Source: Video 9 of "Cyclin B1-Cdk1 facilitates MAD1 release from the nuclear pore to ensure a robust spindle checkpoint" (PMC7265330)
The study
The authors examine how the mitotic kinase cyclin B1-Cdk1 and the spindle checkpoint protein MAD1 work together as human cells enter mitosis. They use RPE1 cells with fluorescent tags and a double point mutation, E53/E56K, in both MAD1 alleles.

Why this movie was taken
It belongs to a targeting experiment. A living cell of MAD1 mutant clone 7D2 expresses POM121, a nuclear pore protein, fused to mTurquoise2 and a GFP-binding nanobody (GBP), designed to bring cyclin B1-Venus to the nuclear pores. Video 8 is the matching cell with normal MAD1. Panels, left to right: cyclin B1-Venus (called YFP), Ruby-MAD2, RFP670-MIS12 (kinetochore marker), merge. The caption gives the merge as MAD2 green and MIS12 red, but the colours look more like cyclin B1 green and MAD2 red. Projected spinning disk confocal Z-stacks, one every 2 min; printed clock 0 to about 50 min. Scale bar 10 µm. The caption names no drug; whether any was added is unsure.

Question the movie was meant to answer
With cyclin B1 directed to the pores in this mutant, where is MAD2 over time, relative to the nuclear envelope and the MIS12 marker, and when does this change?

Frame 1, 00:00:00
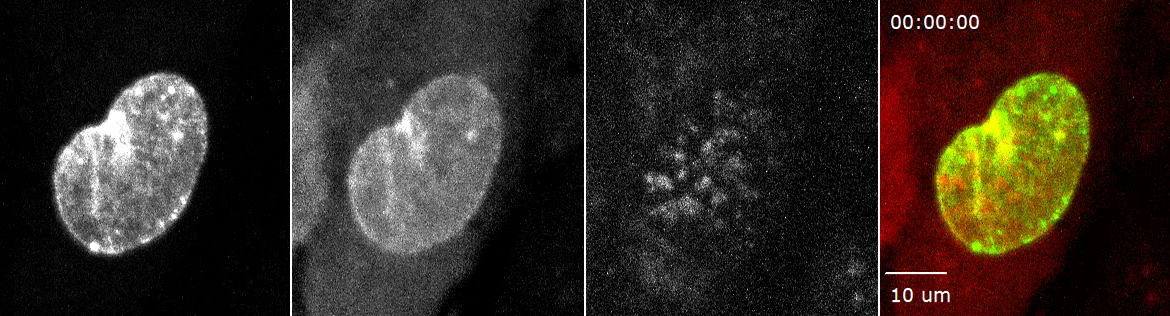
This RPE1 cell has yet to open its nucleus: the envelope is still a continuous, indented boundary. In interphase, MAD1 docks on the nuclear pore basket, largely through TPR, and carries MAD2 with it. At mitotic entry, MAD1-MAD2 must leave the pores and bind unattached kinetochores, where it catalyses production of the inhibitor that restrains the APC/C. Cyclin B1-Cdk1 drives entry and can bind the MAD1 N-terminus; the E53/E56K charge reversals presumably weaken that contact. The POM121-nanobody tether therefore asks whether placing cyclin B1 at the pores by another route can substitute for MAD1 binding, with Ruby-MAD2 reporting where the complex goes.

The tether appears to be working. Cyclin B1-Venus lines the nuclear rim and is nearly absent from the cytoplasm, where it normally predominates until late G2. Its bright streak and the patch at the indentation are probably envelope folds, and the spots may be POM121 clusters. Nucleoplasmic signal may be excess tether, envelope seen face-on in the projection, or the normal nuclear import of prophase. MAD2 is nuclear-enriched with a modest rim, consistent with pore-bound MAD1, and lacks clear kinetochore-like foci. MIS12 marks assembled kinetochores inside the nucleus. G2 or early prophase fits, but chromosome condensation cannot be judged.

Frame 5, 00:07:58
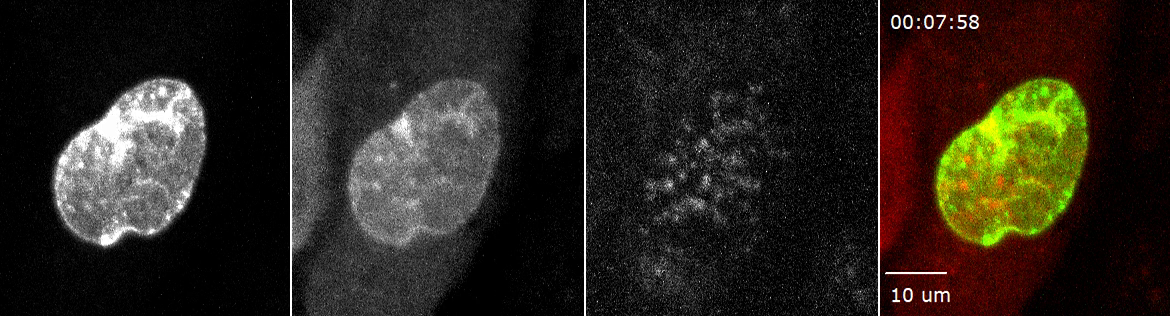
The nuclear envelope is being remodelled but remains closed. The long fold fades as another strengthens across the opposite lobe. After about 4 min the lower margin starts to flatten, and by 7:58 it is plainly dented. Because folds come and go while clusters on the rim persist, they are probably creased membrane carrying the tether. In other cells approaching division, dynein at the pores pulls the envelope along microtubules toward the centrosomes, so the dents may mark those sites. Without a centrosome or microtubule marker, this remains a guess, and cortical tension or chromatin changes could contribute.

The barrier holds: cyclin B1-Venus has not spilled into the cytoplasm and MAD2 stays nuclear-enriched. MAD2 follows the new folds and keeps its rim, as expected if a pool is still pore-bound. Faint MAD2 patches in the lower lobe begin to coincide with MIS12 foci: MAD2 there is about 6% above its surroundings, against 2% at the start, while cyclin B1 shows no such excess, so envelope seen face-on is a poor explanation. A first trace of MAD2 may be reaching kinetochores, but the effect is small. Tethered cyclin B1 has therefore not produced a clear release of MAD2 so far.

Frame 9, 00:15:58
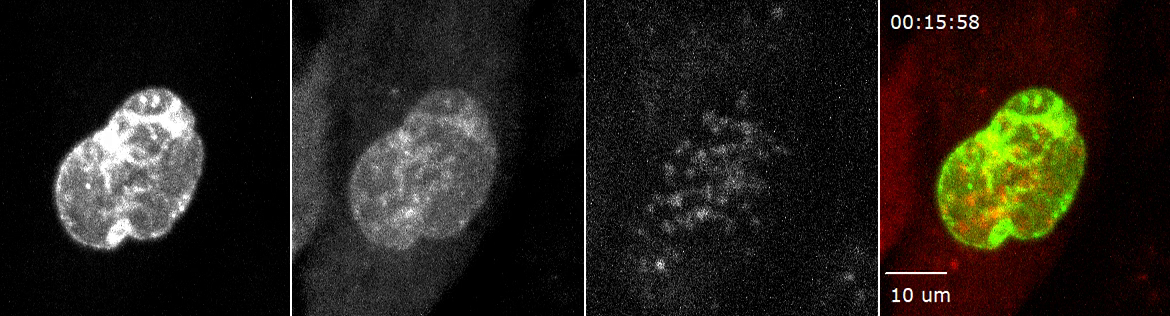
The nucleus appears to be advancing through prophase, and MAD2 is starting to redistribute while the envelope is still closed. From about 10 min, MAD2 gathers into small interior patches that become plain by 14–16 min. Most sit on MIS12 foci: MAD2 there is about 14% above its surroundings at 15:58, more than twice the excess at 7:58, while cyclin B1-Venus has none, so folded envelope does not explain them. This is early kinetochore loading. MAD2's rim and its bright patch at the old indentation lose contrast, until the rim is no brighter than the nuclear interior, while cyclin B1 keeps its rim. That is expected if some MAD1-MAD2 is leaving the pores. Release looks partial, since MAD2 still marks the folds, and this cell alone cannot show that the tether caused it.

The envelope meanwhile deforms further: the lower dent becomes a deep pocket by 10 min and persists, and the upper fold thickens until that lobe is constricted from both sides. Sustained inward pulling by dynein remains a plausible guess. Cyclin B1 stays confined to the nucleus and rim, with no sign of breakdown.

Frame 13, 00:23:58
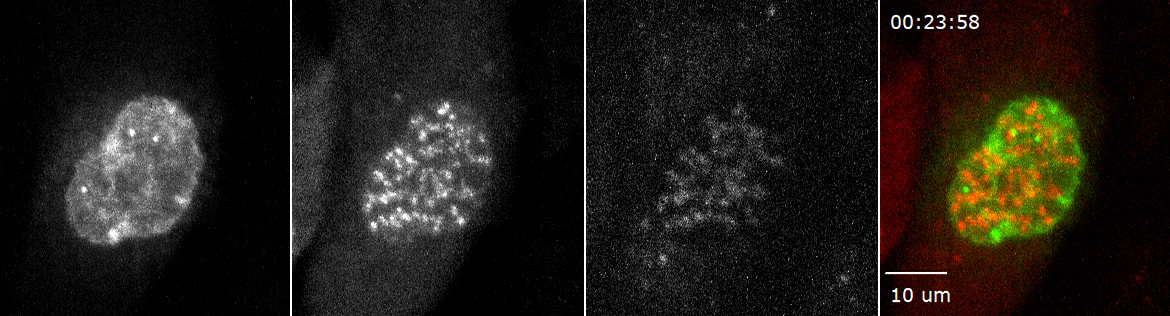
MAD2 loads onto kinetochores before the nuclear barrier opens widely. Patches sharpen into discrete foci by about 20 min and are bright by 21:58, and MAD2 at the MIS12 foci climbs from 14% above its surroundings at 15:58 to 23% at 19:58 and nearly 40% at 23:58. MAD1-MAD2 has therefore probably left the pores for kinetochores in late prophase, despite the MAD1 mutation. In the untethered cell of the same clone (Video 2), MAD2 keeps its rim until cyclin B1 spills out and discrete foci appear only then, and the mutation is reported to delay MAD1 loading until breakdown or just before it [PMC7298293]. Earlier loading here fits tethered cyclin B1-Cdk1 substituting for MAD1 binding, but that is one cell against another, and Video 2 lacks MIS12.

The barrier fails gradually. Cyclin B1-Venus haze beside the nucleus is barely detectable at 19:58, about twice its earlier level at 21:58, and about five times at 23:58, when its folds and rim have faded. The first weak MAD2 loading thus precedes any leak, whereas the bright foci arise as leakage begins. Cytoplasmic MAD2 may then add to the kinetochores. MAD2's diffuse nuclear excess shrinks but is still nearly twofold at 23:58. Much cyclin B1 remains in the nuclear region, plausibly on POM121-bearing membrane that has yet to disperse. Its dimming fits leakage and dilution, although degradation was not measured.

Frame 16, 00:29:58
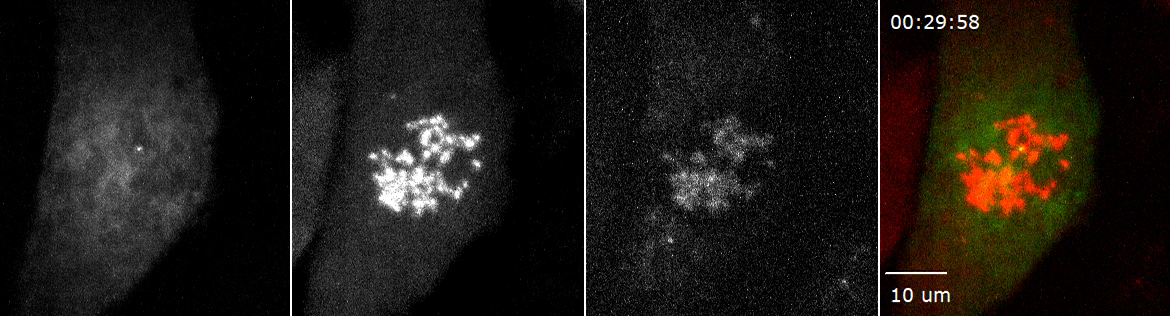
The cell has moved from envelope breakdown into prometaphase with strong checkpoint signalling likely. At 25:58 only a faint, blurred cyclin B1-Venus rim remains; by 27:59 it is gone and cyclin B1 fills the cytoplasm unevenly. POM121 normally disperses into the ER in mitosis, so the mottled haze may mix membrane-tethered and soluble cyclin B1. Most of the bright clusters also vanish, leaving one.

MAD2 stays strongly on kinetochores to 29:58, as expected while most lack stable microtubule attachment. The patches look brighter because kinetochores pack together; the total MAD2 on them does not rise, so loading was nearly complete by breakdown. MIS12 follows the same rearrangement: kinetochores draw inward, and one group forms a rough ring at 27:59, then a compact mass. Microtubule capture and a forming spindle could do this, but overlap in projection also contributes, and no spindle marker or metaphase plate is visible.

Cyclin B1 shows no foci matching MAD2's, only a diffuse patch within the kinetochore mass at 29:58. In an untethered cell with normal MAD1 (Video 1), cyclin B1 does form foci at MAD2-positive kinetochores, but the tethered cell with normal MAD1 (Video 8) shows none either. Sequestration by the tether, or the haze, could therefore account for the absence here, and it cannot be assigned to the MAD1 mutation.

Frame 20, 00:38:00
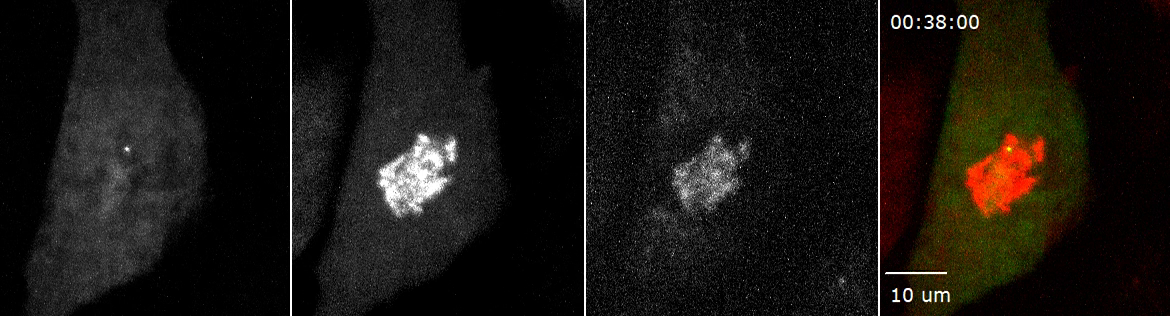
The chromosomes keep gathering in prometaphase, and the checkpoint probably remains on. Outlying kinetochores join the main mass mostly by about 34 min, after which the cluster tightens slowly with one small group still to the side; the area they span almost halves between 29:58 and 38:00, to about 140 µm². MIS12 follows the same contraction, so kinetochores themselves are moving, not just MAD2. They form a compact clump, not a clear metaphase plate.

MAD2 stays bright on them about 14 min after envelope breakdown became plain, although crowding hides individual kinetochores. Dynein normally strips MAD1-MAD2 once microtubules attach stably, so many probably lack such attachment. Slow congression is the simplest explanation. Reversine is unlikely to be present, because a reversine-treated cell of this clone (Video 7) loads no comparable MAD2 and begins separating sisters about 10 min after breakdown. A microtubule poison is not excluded, but the matching cell in Video 8 strips its MAD2 and gathers its kinetochores into a bar, which argues against one if conditions were shared.

Cyclin B1-Venus falls gradually by under a fifth over this interval and becomes more even, which could reflect dispersal, bleaching or slow loss; no abrupt destruction is seen. The diffuse patch within the kinetochore mass persists and may be a spindle or chromosome pool. It does not follow MAD2's pattern, so clear kinetochore recruitment is still absent.

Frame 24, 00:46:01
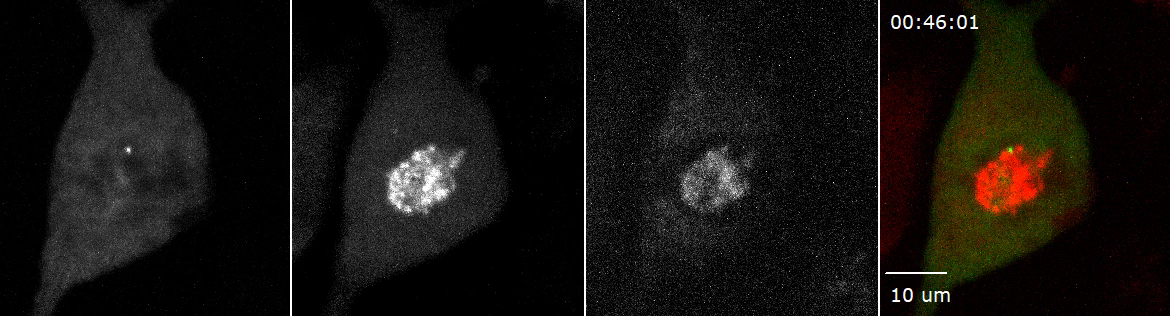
The cell is held in prometaphase with its checkpoint probably still active. About 22 min after envelope breakdown became plain, there is no metaphase plate or sister separation. The kinetochore clump tightens slightly and rounds up, and one small group still projects from its side. MAD2 becomes dimmer and more clearly punctate, but MIS12 dims almost in step, by about a quarter against a third for MAD2. Bleaching or changed overlap therefore explains most of the loss, and broad stripping of MAD2 is not seen. At about this stage the tethered cell with normal MAD1 (Video 8) had lost half of its MAD2 relative to MIS12. That difference fits poorer attachment here, but it rests on one cell each.

The kinetochores increasingly surround a MAD2-poor centre, which begins to show in MIS12 as well. The weak cyclin B1-Venus patch inside the mass, already present at 38:00, fades steadily but is still there at 46:01. In Video 1, cyclin B1 marks the spindle inside a similar kinetochore ring, so the patch is probably spindle-associated. A normal prometaphase ring around a spindle or a monopolar spindle could look like this; a poison-induced clump is less likely.

Cytoplasmic cyclin B1 does not fall abruptly, so the APC/C is probably still restrained. Its last bright cluster hardly moves while the kinetochore mass shrinks past it, leaving it at the mass's edge. Tether aggregate is likelier than kinetochore binding, although untethered cells carry cyclin B1 on spindle poles, so a pole is possible. The cell's upper extension narrows and its lower edge retracts, consistent with slow, incomplete mitotic rounding.

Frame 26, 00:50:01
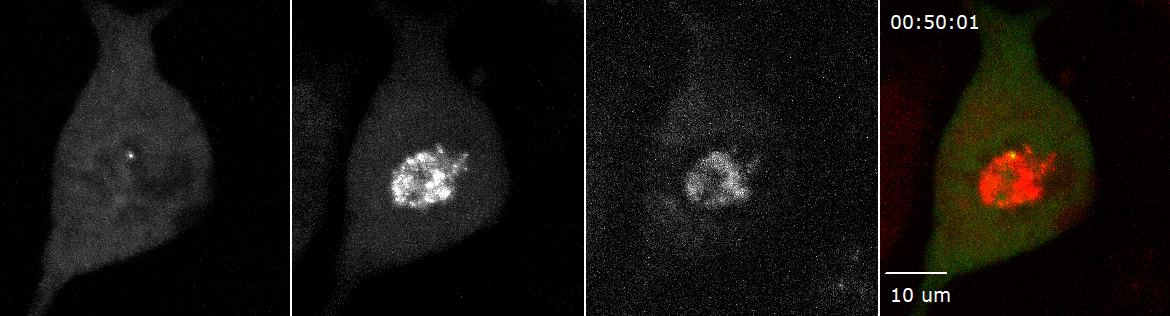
The cell remains in prometaphase, and its checkpoint is probably still on at the end of the movie, about 26 min after envelope breakdown became plain. MAD2 stays bright on the kinetochores, cytoplasmic cyclin B1-Venus declines only gradually, and the sisters do not separate. MIS12 shows the same hollow centre as MAD2, now more clearly, so the kinetochores themselves are arranged around it, rather than central ones having lost MAD2. The tethered cell with normal MAD1 (Video 8) and the untethered parental cell (Video 1) pass through similar rings, and rings are usual in early prometaphase [PMC5832872]. A ring around a spindle seen end-on is therefore the likeliest reading, although a monopolar spindle is not excluded. A few kinetochores still project from the side.

The absence of anaphase is weaker evidence than the MAD2: the Video 8 cell stays undivided long after its kinetochores lose MAD2, so tethering or imaging may itself slow exit. The last cyclin B1 cluster stays at the edge of the MAD2 mass and shifts with it. One spot among many MAD2-positive kinetochores is still more likely tether aggregate, possibly overlapping only in projection.

Overall, MAD2 began leaving the envelope and reaching kinetochores several minutes before the first leak, then formed bright foci as the barrier failed. That is consistent with pore-tethered cyclin B1 bypassing the MAD1 mutation. The untethered mutant in Video 2, with foci only at breakdown, supports it, but proof needs many cells of each kind.

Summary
MAD1 normally holds MAD2 at nuclear pores until mitotic entry, then carries it to kinetochores, where unattached sites keep the APC/C inhibited. In this MAD1-mutant cell, cyclin B1-Venus lines the nuclear envelope from 0:00, so the tether appears to work, while MAD2 is nuclear with a modest rim. The envelope folds and dents from about 4 min but stays closed. From about 10 min, MAD2 gathers weakly on MIS12-marked kinetochores, and by 15:58 its rim no longer stands out from the interior. Discrete foci form by about 20 min and are bright by 21:58.

The barrier fails gradually: a trace of cyclin B1 escapes at 19:58, about doubling the perinuclear haze by 21:58, and breakdown is plain at 23:58. MAD2 stays on kinetochores, which pack into a compact mass by 38:00 and surround a hollow centre by 50:01. No metaphase plate, sister separation, broad MAD2 stripping or abrupt cyclin B1 loss follows, so the checkpoint is probably still on about 26 min after breakdown became plain.

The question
MAD2 starts inside the nucleus and along its rim (0:00), begins to redistribute while the envelope is closed (about 8–10 min), and overlaps MIS12 clearly by 15:58, with MAD2 about 14% above its surroundings at the foci. Overlap strengthens to nearly 40% at 23:58, and MAD2 stays there through 50:01.

The movie answers location and timing fairly clearly: weak loading precedes the first leak by several minutes, while bright foci form as leakage begins. Release looks partial, since MAD2 still marks envelope folds at 15:58. MAD1 itself is not imaged. In the untethered mutant (Video 2), MAD2 keeps its rim until cyclin B1 spills out and foci appear only then, and the mutation is reported to delay loading until breakdown or just before [PMC7298293]. That supports rescue by the tether, but one cell of each kind cannot prove cause.

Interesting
1. The envelope creases and dents for about 16 min before it leaks. Dynein may pull it inward, or pore-tethered Cdk1 may weaken it locally. Untethered mutant nuclei also indent, in Video 2 beside a centrosome-like cyclin B1 spot, so the tether is not required. The deformation is clear; its cause is a guess. Compare tethered and untethered cells with lamin, centrosome and microtubule markers, with and without dynein inhibition.

2. Cyclin B1 forms no foci matching the bright MAD2 kinetochores. It does in an untethered cell with normal MAD1 (Video 1), but not in the tethered cell with normal MAD1 (Video 8), so the tether alone could prevent it. The mutation may add to this but cannot be blamed from this movie. Release the tether acutely at breakdown and measure cyclin B1 at single kinetochores in both genotypes.

3. The kinetochores end as a hollow, MAD2-positive clump without a plate. Video 8 passes through a similar ring but has lost about 80% of its MAD2, relative to MIS12, by the same time after breakdown. Slow attachment in a normal prometaphase ring is likeliest; a monopolar spindle is possible, and a poison less likely. Reversine does not fit, because Video 7 with it loads no comparable MAD2 and divides quickly. Label tubulin and centrosomes, rotate the Z-stacks, confirm drug conditions, and film longer.

